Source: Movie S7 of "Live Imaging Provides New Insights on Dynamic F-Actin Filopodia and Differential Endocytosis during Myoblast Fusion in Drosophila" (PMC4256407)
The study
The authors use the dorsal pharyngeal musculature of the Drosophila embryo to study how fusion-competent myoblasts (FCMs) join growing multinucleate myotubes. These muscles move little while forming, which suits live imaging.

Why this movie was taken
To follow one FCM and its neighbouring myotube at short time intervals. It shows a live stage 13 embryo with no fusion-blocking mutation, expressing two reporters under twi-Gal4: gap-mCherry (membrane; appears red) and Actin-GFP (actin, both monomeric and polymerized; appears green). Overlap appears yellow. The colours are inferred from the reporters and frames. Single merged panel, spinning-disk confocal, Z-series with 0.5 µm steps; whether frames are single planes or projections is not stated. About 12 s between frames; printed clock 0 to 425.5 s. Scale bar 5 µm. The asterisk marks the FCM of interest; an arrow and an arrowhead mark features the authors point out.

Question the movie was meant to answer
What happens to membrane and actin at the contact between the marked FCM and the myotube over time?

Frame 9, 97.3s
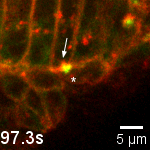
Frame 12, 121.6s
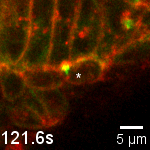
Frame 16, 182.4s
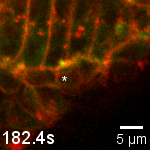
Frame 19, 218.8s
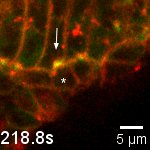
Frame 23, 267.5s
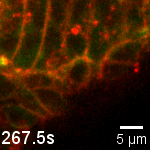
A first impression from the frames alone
The actin focus collapses from its FCM side, survives about 1 µm toward the myotube, then regrows before the cell disappears. Actin-GFP splits into two lobes at frame 14. The FCM-side lobe is nearly gone at frame 15, and the inner one brightens (frames 16-18). The FCM is still separate at frame 19. A focus built in one cell is usually treated as assembling and then dissolving once. This sequence suggests a failed or partial attempt followed by a second one, or a handover from FCM actin to myotube actin or to actin in an invading finger. Both cells carry the reporter and focus changed, so ownership is inferred.

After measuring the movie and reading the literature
Actin spot dims, then partly re-brightens, before fusion
In one fusion event in one fly embryo, the bright actin spot between a muscle-building cell and a muscle fibre faded by about half, shifted about 1 µm to sit on the membrane contact, brightened partly again, and vanished as the cell was absorbed; with one displayed image per time point, we cannot tell whether actin was really lost or moved out of view.

The test that would settle this cannot be run: the public movie gives one processed image per time point, so total actin in the stack is unknown, and both cells carry the reporter. 

Before a fly myoblast joins a muscle fibre it builds a dense actin focus at the contact. The first reader saw it collapse on the myoblast side, survive nearer the fibre, and regrow before fusion. In the one marked event (1 of 1) that sequence is visible. Green around the focus falls from 12,913 at frame 12 to 7,822 at frame 15, climbs to 11,217 at frame 19, and is nearly gone at frame 22. Four other thresholds give the same trough, with recovery to 46-59% of the earlier maximum. Early clipping means the fall is understated. The green centroid shifts 1.0 µm. Bleaching, repeats and misordering are excluded. 

Two details narrow the reading. The inner site appears occupied from frame 1. And the surviving spot sits on the membrane band, not beyond it in the myotube. Neither supports a handover to myotube actin, and the focus never disappears, so 'failed attempt' is too strong. 

Several measurements speak against a purely actin event. Membrane signal in the same disk also falls 24% and returns. The single oval cell beside the focus is replaced by two compartments with a new interface, and the asterisk moves further than the tissue drifts. A different depth may have come into view. Against section change as the whole answer, the two parts of the focus change in opposite directions, and red at the inner site stays high while green rises. 

Of four actin-rich spots tracked in this movie, two show a deep dip and partial recovery, one edge spot fluctuates weakly, and one does not dip. The fate of the other three is unknown, so nothing links dips to fusion. 

The source describes protrusions that extend and retract and focus breakdown before fusion, without a dip or recovery in the passages read. Fig. 2 shows other foci looking weaker mid-series at varying depths; Fig. 6B uses this movie only after fusion; Fig. S2 was unavailable. Another live study reports a dynamic focus lasting 16.8 min. Key older papers could not be read. 

I judge this ordinary remodelling mixed with a changing section. A true two-step focus stays possible at about 10%; the original stacks, with more events, would decide.

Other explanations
1. Depth or section change alone, total actin constant: about 28%. For: new cell outlines, red falling and rising with green, depth differences between published stills of other events. Against: opposite behaviour of the two parts; stable upper membranes. The correlation of changes in the two spots (r=0.51, permutation p=0.03) falls to r=-0.05 without the last step (frame 20 to 21), so it supports no global focus jump. 
2. True partial disassembly followed by a second assembly (two attempts): about 10%. For: 7,822 to 11,217, fusion afterwards. Against: no complete loss, partial recovery only, red dips too, 1 event. 
3. Actin in an invading finger: about 5%. For: TEM fingers 0.5-2.5 µm long. Against: the spot lies on the membrane band, not past it. 
4. Handover to myotube actin: about 2%. Both cells carry the reporter; published work places the focus in the FCM. 
5. Bleaching, gain, repeated or misordered frames: excluded.

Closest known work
Nearest: PMC4256407 (source, opened): same movie; changing protrusions at a persistent FCM focus and breakdown before fusion. Left as new: the measured partial dip, 1 µm shift onto the membrane band and partial recovery in one event. 
PMC4546610 (opened, passages): live focus lifetime 16.8±6.9 min (n=5), a dynamic structure that forms and resolves; no two-phase course in passages read. 
PMC8834112 (opened, passages): review; large FCM focus, thin founder sheath; no dip in passages read. 
PMC5047678, PMC12854672, PMC5550915: search abstracts only. 
Two ids tried from memory for an earlier paper were not in the open collection. The original live-focus papers were not read, so absence in print is not established.

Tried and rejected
Misordering: correlations support file order; only labels wrong. Bleaching or gain: cytoplasm flat. Repeated frames: none. Global focus jump: no drop in correlation or sharpness, and covariation of two spots rests on one step. Regional correlation of upper versus FCM layer did not discriminate depth change, and had no positive control. Inner spot inside the myotube: it lies on the red band. Clean two-lobe split: not found. Membrane signal constant through the dip: false, it falls 24% and returns.

